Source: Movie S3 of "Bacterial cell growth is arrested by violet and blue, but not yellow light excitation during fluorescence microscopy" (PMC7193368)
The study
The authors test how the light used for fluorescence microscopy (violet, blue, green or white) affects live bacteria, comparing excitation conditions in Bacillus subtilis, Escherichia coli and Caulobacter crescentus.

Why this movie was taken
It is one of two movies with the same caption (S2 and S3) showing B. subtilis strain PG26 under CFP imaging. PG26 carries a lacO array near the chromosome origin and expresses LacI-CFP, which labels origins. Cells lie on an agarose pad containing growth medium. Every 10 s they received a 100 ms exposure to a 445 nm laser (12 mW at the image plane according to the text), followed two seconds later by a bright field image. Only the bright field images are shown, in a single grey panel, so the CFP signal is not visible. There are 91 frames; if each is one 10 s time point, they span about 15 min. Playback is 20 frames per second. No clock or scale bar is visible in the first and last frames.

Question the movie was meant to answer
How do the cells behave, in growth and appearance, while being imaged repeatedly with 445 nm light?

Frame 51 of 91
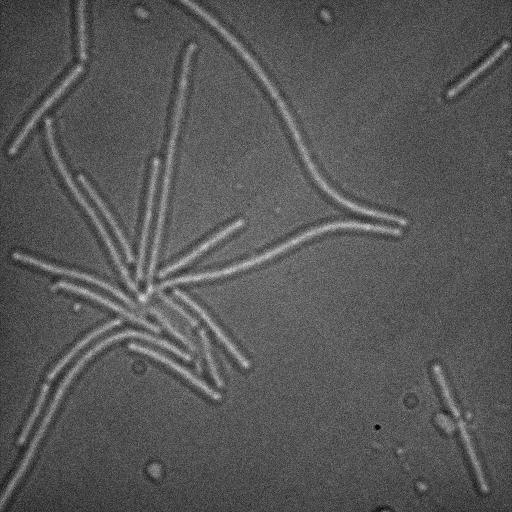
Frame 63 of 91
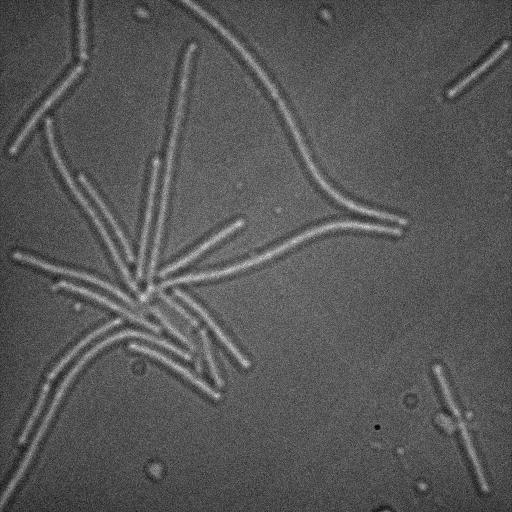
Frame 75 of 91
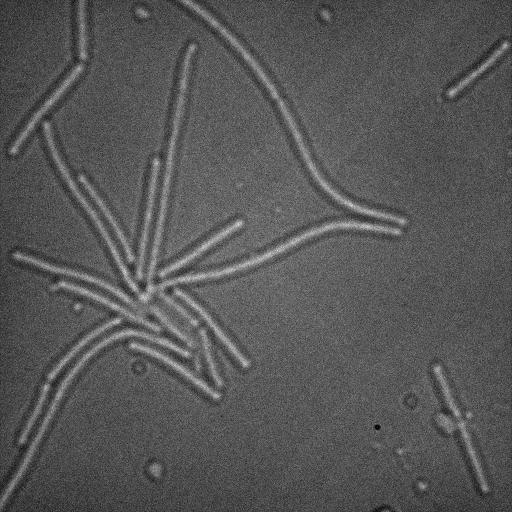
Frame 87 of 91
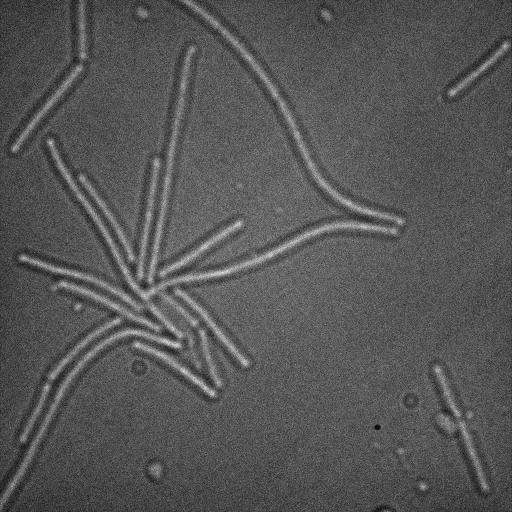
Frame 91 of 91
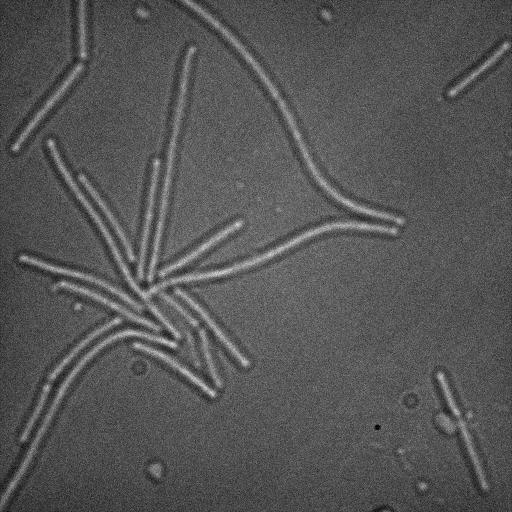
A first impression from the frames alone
One joined sister contracts strongly while the other barely changes. Seen: the free pole of one rod moves steadily toward the junction in the last 40 seconds (about 13 percent of rod length in the notes), while its attached sister keeps nearly the same length after 14 minutes of constancy in both. Inference: the sisters share medium, pad and almost the same light, so the failure is probably decided within each sealed compartment. Candidates are a stochastic leak, different repair or antioxidant stock, or different LacI-CFP content. A drying pad predicts a more similar response.

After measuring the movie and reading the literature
Joined bacteria shrink at different times under blue light
At the end of a blue-light imaging series, one of two end-joined bacteria shortens by about 14% in 30 seconds while its neighbour barely changes; in a longer movie of a mutant, both members shrank in 7 of 10 joined pairs but often a minute or more apart.

Two Bacillus subtilis rods lie end to end, apart from the fan. Both keep nearly constant length for over fourteen minutes of 445 nm pulses. Between frames 88 and 89 the upper rod begins to shorten: 57.6, 54.1, 51.0, 49.6 px, 14% in 30 s. Its image narrows and brightens by about a third; the lower rod's does not. Nearby debris is stable to about half a pixel. The observation is real, in one pair, with one correction: the lower rod creeps by about 3%.

The tests that would settle the meaning cannot be run. There is no membrane stain, no CFP channel and no later footage, so a closed septum, the cause and the lower rod's fate are untested. That the rods are sisters is assumed from their position.

The longer movie S6, a ytvA mutant under the same light, offers an indirect test. Both members of 7 of 10 tracked joined pairs ended at 84-89% of their length, close to the S3 rod's 86%, with midpoints 6 to 111 s apart. Three of those 7 pairs pass through the state seen in S3; four do not. Delay is therefore the likeliest reading for the lower rod. Against it, in 3 of 10 pairs at least one rod did not contract fully, so sparing remains possible. Pair lags were not smaller than shuffled lags (6.1 against 6.7 frames, p=0.30), but seven pairs leave a correlation anywhere from about -0.5 to 0.8, so independence is allowed and not shown. The S3 rod also shrank faster than all 14 S6 rods measured, so the two events may not be identical.

A held but pressureless lower rod is unlikely because its outer pole is free, though two S6 rods shortened without net darkening, so contrast alone is weak evidence. Drying fits poorly with neighbours that differ by up to two minutes. Bright-field S1 shows the same cells without collapse by eye, but is too short to exclude late drying. Leak, repair stock and LacI-CFP content remain guesses.

The paper reports that some cells shrink late in S2, S3 and S6; Figs 1 and 2 show no timing or pairs. Independent fates of E. coli sisters under heat are published (PMC5559607). What is left is a new case of a known kind. A useful by-product: S2 and S4 share a field yet carry different strain captions.

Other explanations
(1) One member is truly more resistant or spared: 0.15. For: P5 and P12 in S6, two low-shrinkage rods in P3; S3 ends 30 s after onset. Against: 7 of 10 pairs end alike. (2) Lower rod lost pressure but is held by debris at the junction: 0.08. For: debris sits there, and interior contrast proves to be an imperfect readout, since two S6 rods (P9A, P10B) shortened 11-16% without net darkening. Against: its free pole is unattached and stays put; width and contrast do not change. (3) Pad drying or osmotic rise as direct trigger: 0.07. For: slow 1-3% shortening before collapse; S1 is too short to exclude late drying. Against: neighbours microns apart differ by up to about 110 s, and the P3 rods hardly shrink next to P2 rods that lose 14-15%. (4) Focus or tracking artefact: 0.02. (5) Local light gradient: not measured; unlikely alone over a few microns (inference); remaining 0.03.

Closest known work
Nearest on the event: PMC7193368 (source, opened): same movie, shrinkage of some cells. Nearest on the idea: PMC5559607 (opened, passages): E. coli sister survival after heat becomes uncorrelated within the first decile of the cell cycle; different organism, stress and readout. PMC13420454 (opened, passages): abrupt E. coli shrinkage with antimicrobial peptides at growth arrest; no joined-pair comparison in passages read. PMC8005082 (opened, passages): 405/450 nm killing without rapid lysis, depolarisation suggested; other species, bulk. Left as new: timing and endpoint of shrinkage in end-joined B. subtilis rods under 445 nm light, from 1 S3 pair and 7-10 S6 pairs.

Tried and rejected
Earlier claims dropped: that collapse is generally abrupt (0 of 14 S6 rods matched the S3 speed) and that joined rods are no more synchronous than strangers (n=7, interval too wide). First edge finder failed in S3 frames 5-7 and S6 P2/P5; continuity tracking used instead. P3, P5, P12 left out of the lag statistic for little contraction or poor fit; this selection may bias lags low. S6 interior darkening rejected as an onset marker (P9A, P10B). S2 paths missed the cells. Several S3 fan-cell tracks unreliable.

